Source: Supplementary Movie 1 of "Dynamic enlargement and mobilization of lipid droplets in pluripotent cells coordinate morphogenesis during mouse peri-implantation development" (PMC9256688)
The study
The authors examine lipid droplets, the organelles in which cells store neutral lipids, in mouse embryos around implantation and in mouse embryonic stem cells (ESCs), and test what droplet-surface proteins and lipid storage do in these cells.

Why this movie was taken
It is part of the basic description of lipid droplets in living ESCs. The cells are E14 mouse ESCs, with no genetic change described for this movie, cultured in medium supplemented with knockout serum replacement (KSR), which serves as a source of fatty acids. Live cells were pulse-labelled with BODIPY 493/503 (green), a dye for neutral lipids that marks lipid droplets; cell outlines and nuclei are not labelled. Single panel, confocal microscope, 37 °C and 5% CO2. Each frame is a maximal projection of a z-stack (1 µm steps), with stacks taken every 2 min. The file has 452 frames; if each is one time point, it covers about 15 h, but the total duration is not stated. No clock or scale bar is visible in the first and last frames.

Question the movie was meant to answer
How do the lipid droplets of living ESCs behave over time in KSR medium, in their number, size, arrangement and movement?

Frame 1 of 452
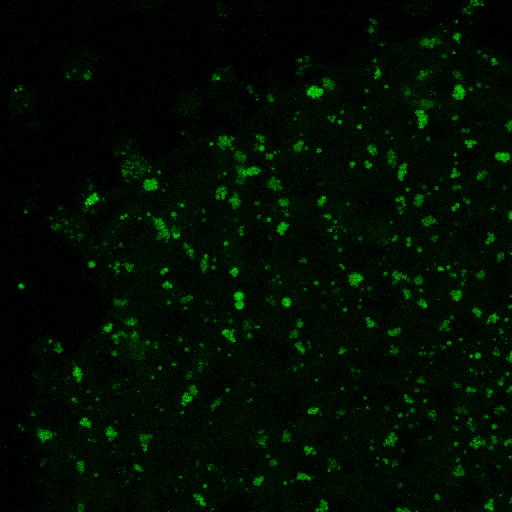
These mouse ESCs are storing fat: their lipid droplets already hold enough neutral lipid to take up BODIPY 493/503 strongly. In mammalian cells generally, incoming fatty acids, here supplied by KSR, are activated to acyl-CoA and esterified in the ER, largely to triglyceride. The lipid buds into the cytosol as an oil core under a phospholipid monolayer, whose proteins, such as perilipins, limit access by lipases. Droplets then grow by local synthesis or fusion, shrink by lipolysis or lipophagy, and can travel along microtubules. The movie asks how these processes balance in living ESCs.

At the start, the droplets are numerous and uneven in size. Many sit in compact, grape-like clusters with lumpy outlines, among scattered small single droplets; a few larger bodies are smooth and round, including a touching pair. The clusters suggest droplets that are tethered or gathered in one part of the cytoplasm without having merged, although projection can also stack separate droplets. The droplet-rich area ends against a nearly empty zone, probably the colony edge, where a few dim, speckled, rounded patches could be loose or unhealthy cells. Without membrane or nuclear labels, droplets cannot be assigned to individual cells, and one frame says nothing about movement or turnover.

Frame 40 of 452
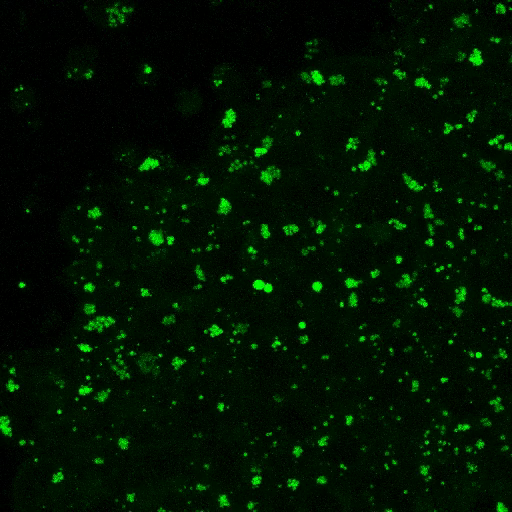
Over about 80 minutes, if each frame is one 2-min time point, the ESCs keep moving their lipid stores around without clearly pooling them into larger droplets. Clusters shift, stretch and loosen, and several still show separate small droplets, supporting tethering or crowding over a single merged body. Motors and ER or droplet–droplet contacts could do this, but cell movement alone also carries droplets about.

The smooth touching pair turns repeatedly and travels inward together with its solitary round neighbour, probably borne by the same moving cells. The pair has not fused, so contact alone is not enough; an intact surface monolayer and protein coat would resist coalescence.

At the lower colony edge, clusters now occupy formerly empty space, suggesting cells spreading or migrating outward. Several dim outlying patches barely move, fitting loose or inactive cells. Overall brightness falls and recovers across the whole field, so the brighter signal now is not evidence of more lipid.

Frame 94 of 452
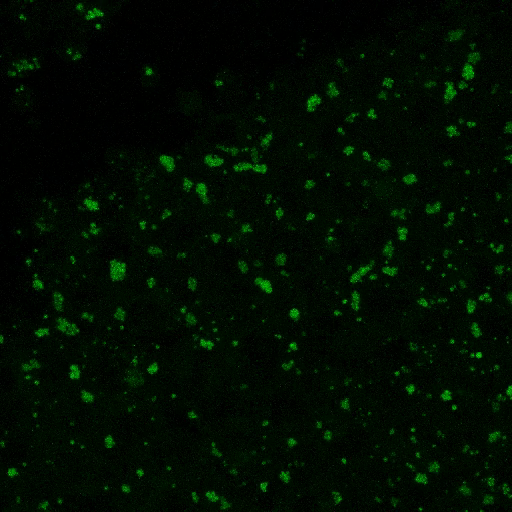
The ESCs keep most of their lipid in clustered droplets, and they reshape these clusters without clearly turning them into single large droplets. One large cluster near the colony edge loosens, draws out into a slanted band, then becomes compact again by frame 94, still grainy. That reversibility fits separate droplets held by changeable contacts, probably rearranged by motors or by the cell's own shape changes.

The smooth pair stays in contact as it turns, but its partners grow unequal: the smaller lobe is about 0.85 of the larger one's width in frames 41–59 and about 0.75 by frames 81–94. The first hint is therefore of lipid passing slowly from the smaller droplet to the larger while both keep their own outlines. A lobe sinking below the best-imaged depth could also look smaller, so transfer is not yet secure.

The colony front advances farther into the empty side, where clusters now occupy previously bare ground. Beyond it, some droplet-bearing cells appear to travel and rearrange while neighbouring dim patches stay put, so not all the outlying cells are inactive.

Signal rises and then falls across the field, also in stationary droplets, returning to about the level of the earlier dip. This is a fluctuation in imaging or dye signal, so neither lipolysis nor loss of the smallest droplets can be inferred.

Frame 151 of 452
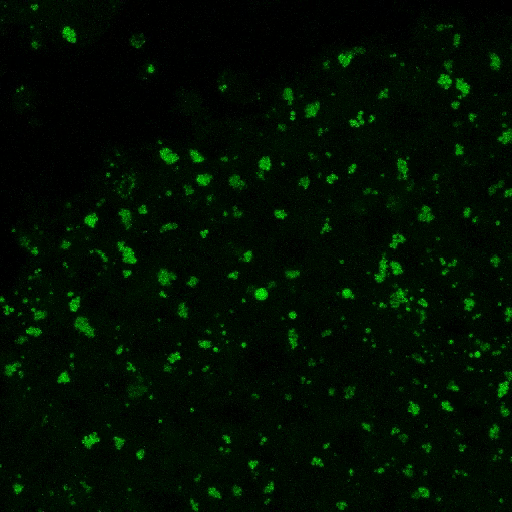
The smooth droplet pair probably fuses by slow lipid transfer, the first likely fusion in these ESCs. The smaller droplet shrinks while still attached, from about 0.75 of its partner's width at frame 94 to 0.65 by frames 111–119 and about half by frames 126–132, and cannot be told apart after about frame 135. The larger one widens meanwhile to a single round body about 1.2 times its width at the start of the movie, close to what the two starting volumes would make together. Two oil cores coalescing abruptly would instead round up within a frame or two. In other cells, CIDEA and CIDEC drive this kind of fusion, in which a donor droplet empties gradually into a larger acceptor over hours [PMC4755750, PMC9989828]; no such protein is reported here. When the lobes overlap around frames 117–118 they only look merged, and they are distinct again at frame 119. The solitary round neighbour moves away, so these bodies are probably not in one cell, contrary to my earlier suggestion.

Most stores follow another course. A large cluster behind the colony front travels inward yet stays grainy, while nearby groups stretch into chains and gather again; close packing therefore does not usually lead to merging here. At the front, a nearly stationary cell shows fine droplets ringing an unlabelled centre, perhaps its nucleus. The front advances little, except on the left flank, where bare ground keeps filling.

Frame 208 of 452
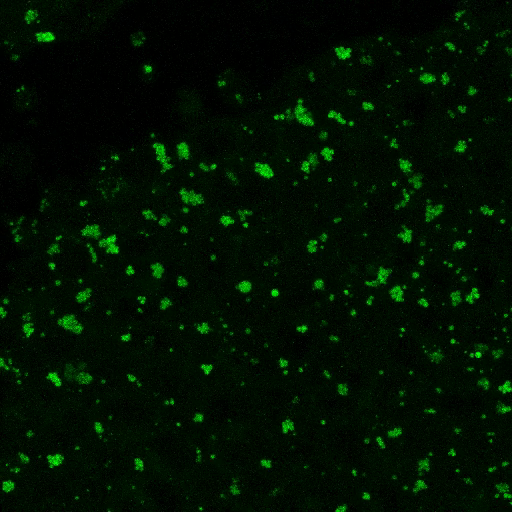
The ESCs mostly regroup their droplets rather than combine their lipid. Behind the colony front, two large clusters come into contact around frames 167–169, nearly touch again around frames 175–179 and are clearly apart by frame 184, both still grainy. The larger of them keeps switching between elongated, compact and branched. Nearer the upper edge, two clusters seem to gather into one larger group that also stays grainy. Such reversible contacts fit weak tethering, or separate cells pushing past one another, with monolayers and coat proteins keeping the oil cores apart.

The large smooth droplet remains a single round body of steady width and never shows two lobes again, as expected once the donor's lipid has been taken up. A small smooth body comes close to it without joining it, possibly in another cell.

At the left front, a bright cluster appears by frame 158, fades in place to dim speckles by frame 179, returns dimly in the same place around frames 182–191 and fades again by frame 195, while droplets beside it hold still. Its lipid was neither scattered nor consumed; the cell probably shifts vertically through the imaged depth. On the left flank, cells continue to spread slowly into the remaining bare ground.

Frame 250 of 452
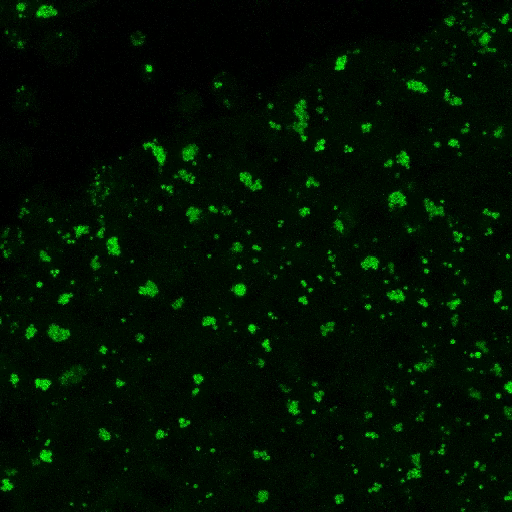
The ESCs still change how their lipid is grouped far more than how much sits in any one droplet. The large smooth droplet gives the clearest test: its small smooth neighbour approaches from one side by frame 225, overlaps it around frame 229, giving a lumpy outline, and has passed to another side by frame 231, clearly apart by frame 233. A pass this quick suggests the small body slid past or crossed at a different depth, perhaps in another cell. If they truly touched, the contact was too brief for slow lipid transfer. The large droplet stays round and about as wide.

Behind the front, a compact cluster elongates by frame 229, broadens, then becomes two joined lobes by frame 250, both grainy. The grouping is therefore loose enough to split, perhaps pulled by motors or cell shape change. Deeper in the colony, small single droplets become more evident from about frame 222, so local dispersal, new droplets or incoming cells are all possible.

At the upper-right edge, clusters surrounded by fine droplets appear, probably with cells moving in. On the left flank, cells have now covered the last bare ground. One outlying cell's cluster shifts away while neighbouring patches stay fixed.

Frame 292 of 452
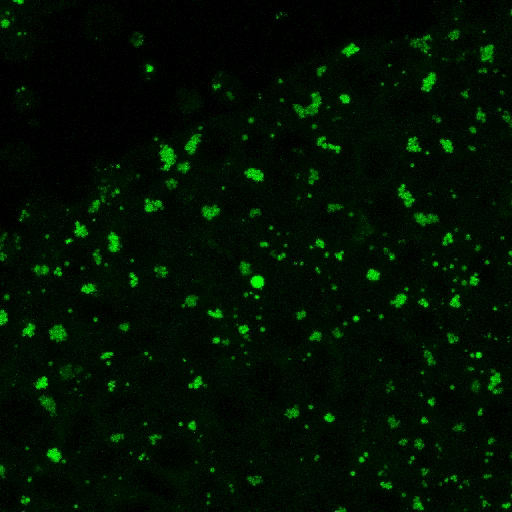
The ESCs still regroup their droplets without pooling the lipid. The cluster that had become two joined lobes at frame 250 is compact by frame 257, lobed again by frames 264–271, and a grainy oval at the end, so its apparent splitting was a reversible shape change. Nearer the edge, a long cluster shortens, then opens into a bent, two-armed group, as expected of separate droplets held by changeable contacts while motors or cell deformation rearrange them.

The large smooth droplet stays round but brightens from about frame 271, with little change in width, while stationary outlying patches do not brighten similarly. It may have moved to a depth or focal position that records it better; added lipid or dye is possible, but growth is not shown. A grainy cluster comes alongside it by frame 285 and remains distinct at frame 292, so proximity again does not produce visible fusion.

At the upper edge, some clusters shift outward, probably carried by spreading cells. The front cell's ring of fine droplets becomes less clear, through regrouping or cell reorientation.

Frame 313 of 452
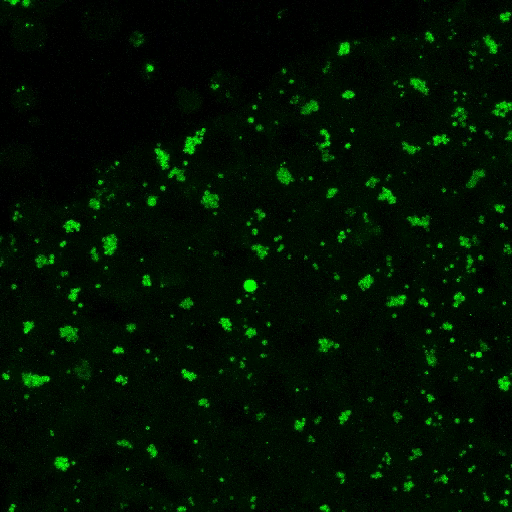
The ESCs continue to keep droplet contact separate from droplet merging. The grainy cluster beside the large smooth droplet moves away over the interval and is clearly apart by frame 313, still grainy. The two were therefore not lastingly tethered, and perhaps never touched if they lay at different depths or in different cells. The smooth droplet stays round and about as wide, while its brightness persists, so a passing focus fluctuation now explains the brightening less well; a lasting depth change remains possible.

Near the edge, the bent, two-armed cluster resolves by frames 303–306 into a bright compact group and a dimmer one, which thins by frame 313. This fits splitting through loose contacts, though two overlapping groups could also have drifted apart. Just inside, a dim cluster comes against a bright chain without fusing. Deeper in the colony, two clusters appear to gather into one elongated, grainy group. Splitting and gathering thus proceed together, probably driven by motors and cell deformation, with no clear net pooling of lipid.

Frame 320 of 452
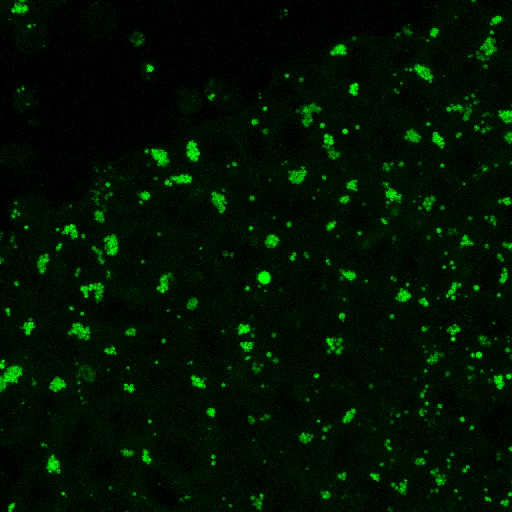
The ESCs can remodel a droplet cluster within minutes, and across these roughly 14 minutes (at one stack per 2 min) they reshape several with no clear fusion. Near the upper colony edge, a compact oval cluster opens by frame 318 into a three-armed, grainy group, while the chain just inside it contracts into two adjoining clumps. Farther back, a branched cluster bunches up, narrows and then loosens. Opposite changes in close neighbours argue for local causes, probably motors or each cell's own deformation, over a colony-wide response.

Toward the left margin, an elongated cluster separates into two grainy groups by frame 317, and one nears droplets already at the margin. Loose contacts giving way would explain this; sharing between dividing daughter cells is possible but untestable without nuclei.

The two clusters from the earlier split at the front remain apart, the dimmer one drawing out and brightening again, so its thinning was not lipid loss. The large smooth droplet stays round and moves inward, mostly after frame 317, alongside similar shifts nearby, so cell movement probably carries it.

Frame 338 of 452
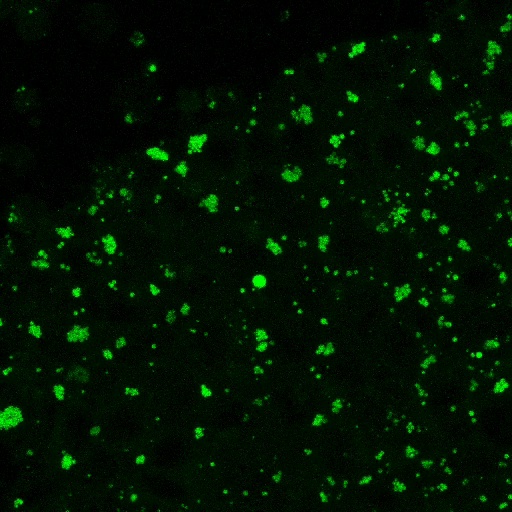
The ESCs here gather droplets into the largest group in view without visibly merging them. The cluster that was nearing the left margin joins droplets already there by about frame 323, and by frame 332 the aggregate is compact and nearly round. It stays grainy, so it is probably many droplets packed together, not one coalesced oil body. As it rounds up it also drifts along the margin and is partly out of view by frame 338, probably carried by its cell; whether one cell holds it all cannot be told.

Others disperse. Deeper in the colony, a compact cluster appears to open into a burst of fine droplets, which motors moving outward along microtubules could produce. Behind the front, a branched group contracts, briefly stretches into a thin line, regathers and breaks into smaller clumps. Two front clusters touch around frame 335 and are apart again by frame 338, another reversible contact. The large smooth droplet stays round, with no clear change in width.

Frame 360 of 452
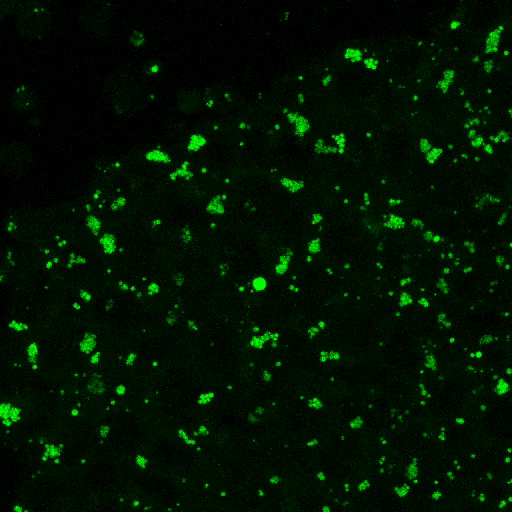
The ESCs show that dispersal is reversible too. The cluster deeper in the colony that had opened into a burst of fine droplets stays ragged and branched until about frame 349, then draws in to a compact, nearly round group by frame 353, remaining grainy to the end with fewer loose droplets around it. Its lipid was evidently not consumed in the burst. A switch in net motor direction along microtubules could gather the droplets again, though cell rounding could as well.

Behind the upper front, two small groups meet by frame 342 and stay joined, but as a string that curves into an arc by frame 356, then a U-shape. Such a string of separable droplets fits linked surfaces, perhaps bent around another organelle, rather than pooled oil. A neighbouring pair repeatedly touches and parts.

The large aggregate at the left margin becomes looser and knobbly by frame 360, which supports packing over coalescence. The large smooth droplet stays round as another grainy cluster comes close without merging.

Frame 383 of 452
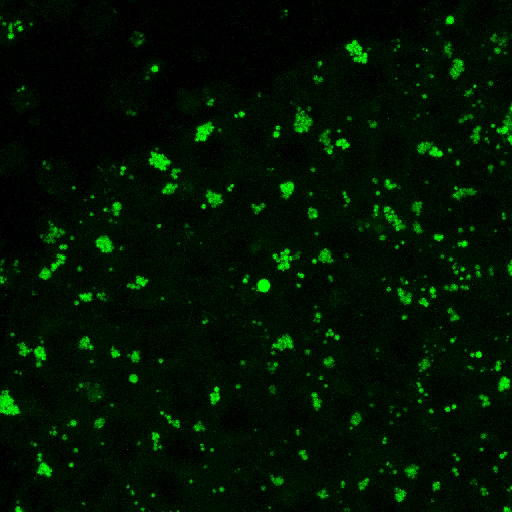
The ESCs split and join droplet clusters side by side, so packing is still set locally and no new fusion is evident. Just behind the front, a branched group draws into a narrow slanted band by frame 371, thins to a string by frame 375 and parts into two grainy groups by frame 379. Stretching before parting fits weak contacts yielding to opposed pulls, probably from motors or cell deformation. The U-shaped string likewise resolves into two groups, so its linkage was not lasting.

On the left of the front, an elongated cluster loosens into fine droplets around frames 366–370 and regathers as a loose group slightly farther out by frames 371–375. At the same time the colony's left flank draws back and bare ground reopens there, reversing the earlier spreading. The cells are probably contracting or rounding up, which would also deform and shift the clusters they carry.

Beside the large smooth droplet, a grainy cluster tightens, becomes ring-like, then opens into branches, while the smooth droplet stays round and unmerged. Beyond the colony, bright droplets appear in the far corner by frame 379, probably carried in by a motile cell.

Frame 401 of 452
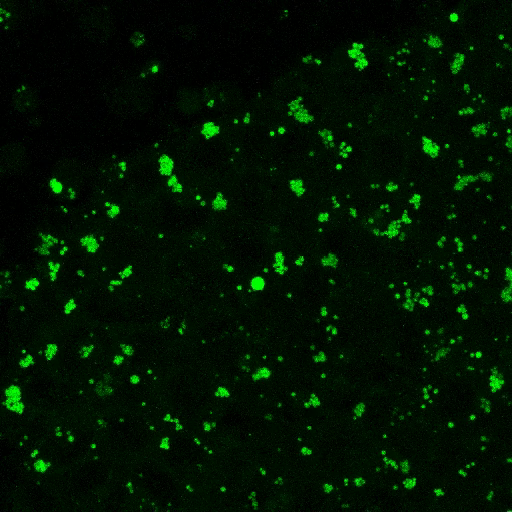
The ESCs still remodel their droplet groups without visible fusion. Behind the left front, a small cluster draws out and, from about frame 395, parts into two neighbouring groups; just below, two clusters come together around frames 389–395 and are separate again by frame 401. Deeper in the colony, an adjoining pair packs into one compact, grainy group by frame 392 and stays so. Loose contacts under shifting motor forces or cell deformation explain all three.

At the left front, a faint body brightens sharply between frames 388 and 392, far too fast for lipid synthesis, so a moving or rolling cell probably brought it into the imaged depth. By frame 400 it shows two smooth, unequal lobes, which makes it a second large touching droplet pair, still unmerged, with a short string of small droplets beside it.

The aggregate at the left margin comes back into view as two grainy lobes, further evidence of packing. The large smooth droplet stays round, its width steady, and a much smaller droplet keeps its place against it throughout, so lasting closeness can go without fusion. The far-corner droplets shift toward the margin, consistent with a motile carrier.

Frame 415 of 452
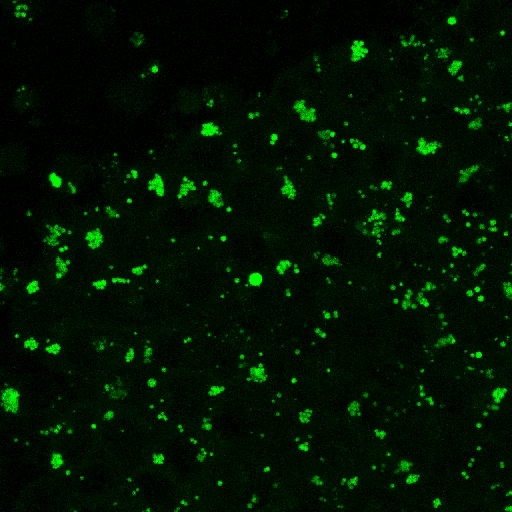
The ESCs are still packing and unpacking droplets without visible fusion. The aggregate at the left margin goes from two lobes to one compact group by frame 406 and holds that form while drifting away from the margin and back. Its grain persists, so its droplets have probably packed more tightly rather than coalesced, carried by their cell.

Nearby, the tail of a small cluster lines up as a string of separate droplets by frame 406, bunches up by frame 410, and is a string again by frame 415, when a second cluster has moved in beside it. Droplets travelling along a shared track, such as a microtubule, would produce this, though a narrow gap between organelles could also align them.

Just behind the left front, two adjoining clusters part between frames 413 and 415. Deeper in, a branched cluster loosens into smaller grains. The smooth two-lobed body at the left front keeps its shape and its unequal lobes through the interval, so this second pair stays in contact without rapid merging; slow transfer would not show in so short a time. The large smooth droplet stays round. The far-corner droplets come further into view as a loose ring, perhaps around a nucleus.

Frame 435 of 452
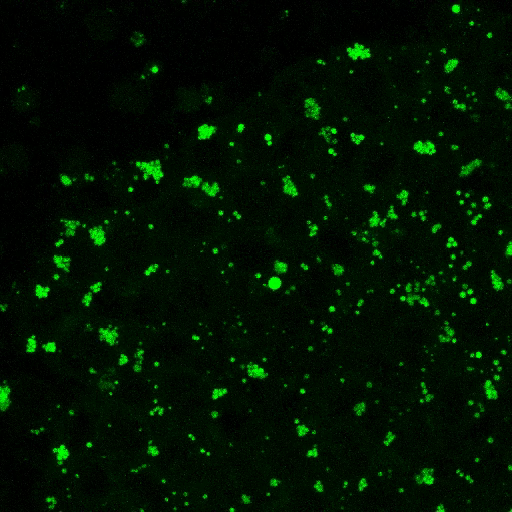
The ESCs here gather droplets more than they scatter them, still without visible fusion. Inside the left front, a dim scatter becomes a bright, grainy group between frames 424 and 428, then enlarges. Motor-driven gathering would explain this, though droplets rising into better-imaged depth could contribute. The string nearby collapses into a small clump; this separates from its neighbour by frame 422 and lies almost against it again by frame 435. At the front, a small group joins a larger cluster, and the pair that had just parted comes back into contact, so parting was again reversible.

The smooth pair at the left front turns and dims around frames 422–424, then brightens again by frame 428 as the same compact, lobed body. It therefore probably left and re-entered the best-imaged depth, and neither dispersed nor lost its lipid.

The large smooth droplet, still round, jumps toward its grainy neighbour between frames 428 and 432 while that cluster barely moves, and the two come close without merging. They are therefore not rigidly linked, and may belong to different cells. The tiny droplet beside the large one goes with it, as expected if both lie in one cell and are tethered or confined together. The far-corner ring has left view, consistent with a motile carrier.

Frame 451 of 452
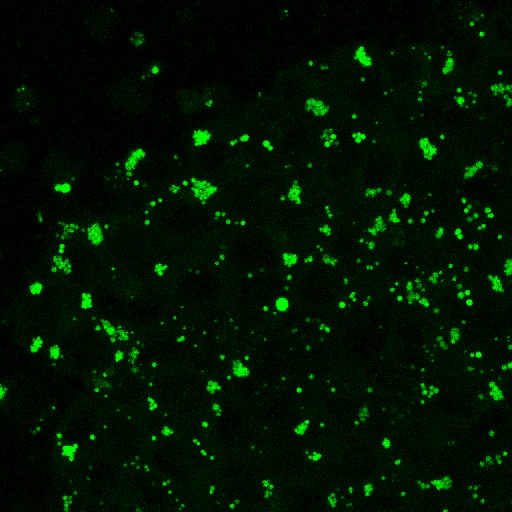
The ESCs end the movie as they began, with most of their lipid in grainy clusters of separate droplets. Behind the left front, two adjoining clusters bunch into one compact group by about frame 443, still grainy. From frame 446, single droplets trail from both sides of it in an arc around a dark oval in the faint cell background, almost certainly a nucleus. Droplets thus line up along the nuclear surface while others gather beside it, perhaps because the nucleus confines them or because microtubules run around it.

Nearby, two small groups pack into one. The cluster below them draws out into a slanted band, and from about frame 443 one smooth droplet wider than the surrounding grains stands out in it. Local fusion could have made it, or loosening and a change of depth may have exposed a droplet already there. The smooth pair at the left front brightens again and still shows two unequal touching lobes at the end.

The large smooth droplet steadily separates from its grainy neighbour, further evidence that they are not firmly tethered. It stays round and about as wide, so the early slow fusion remains the only convincing one seen. Along the left flank the colony edge draws back further. Regrouping clearly outpaces visible fusion here; total lipid remains unresolved.

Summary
These mouse ESCs keep neutral lipid in many separate droplets and constantly change how those droplets are grouped. From other work, each droplet is an ER-derived oil core under a phospholipid and protein monolayer that resists merging, while motors and organelle contacts set its position. Times assume one frame per 2 min.

At the start, grape-like clusters lie among scattered singles. Over about 15 h, clusters stretch, split and regather, often within minutes, yet stay grainy; two touch and part at about 5.5–6.1 h. Deeper in the colony, a cluster bursts into fine droplets by about 11.2 h and is compact again by 11.7 h, so its lipid was not consumed. One smooth touching pair fuses slowly: between about 2.5 and 4.5 h the smaller droplet shrinks while still attached and the larger widens, and the product stays round to the end. Neighbouring clusters often change in opposite ways, suggesting local control, probably by motors or cell deformation. The colony fills bare ground quickly in the first 3 h and more slowly on its left flank to about 8 h, then draws back there from about 12 h; motile cells carry droplets across the field.

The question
The movie answers partly. Arrangement and movement are clear: ESC droplets are mobile and form loose, reversible clusters that outlast individual contacts (frames 167–184, 250–292, 332–353, 383–415). Fusion does occur, convincingly once and by gradual transfer (frames 75–135); a second smooth pair stays unmerged from at least frame 400 to the end, and one wider droplet emerging in a cluster at frame 443 is only a candidate. Size is partly answered. Droplets remain uneven and mostly small; bright resolved bodies shift modestly toward larger sizes late on, but packing and focus could contribute. Stationary droplets brighten too, so brightness is no measure of lipid gain. Number is unresolved: bright resolved spots fall by roughly 10–15%, mostly in the first 5 h, but projection overlaps droplets and cells enter, leave and change depth. Without outlines, amounts per cell, synthesis and lipolysis cannot be judged.

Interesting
1. A few clusters scatter and regather or split in two over tens of minutes (frames 313–320, 332–353). Over 15 h many ESCs should divide, so mitotic partitioning of lipid is possible. Confidence is low; a histone reporter and membrane marker would test it.

2. The fusing pair changes like a donor and an acceptor. The smaller droplet falls from about 0.9 to about 0.5 of its partner's width, and the final droplet is about 1.2 times as wide as the larger starting one, as conserved volume predicts. In other cells CIDEA and CIDEC drive such slow, smaller-to-larger transfer over hours [PMC4755750, PMC9989828], so a CIDE protein at the contact is a good guess. Yet a tiny droplet stays beside the product for over 4 h (from about frame 296) without vanishing, so closeness is not enough. Confidence is fairly high for slow transfer and low for its cause. Fast three-dimensional imaging with a tagged CIDE protein, and the same movie in cells lacking CIDEA, would test it.

3. Droplets line up in strings and arcs (frames 356–360, 406–415, 446–451), the last around a dark oval that is almost certainly a nucleus. Shared microtubules could align them, or nuclei and cell borders could confine them. The alignment is fairly certain, its cause is not. Microtubule and nuclear dyes, then brief nocodazole, would separate these.

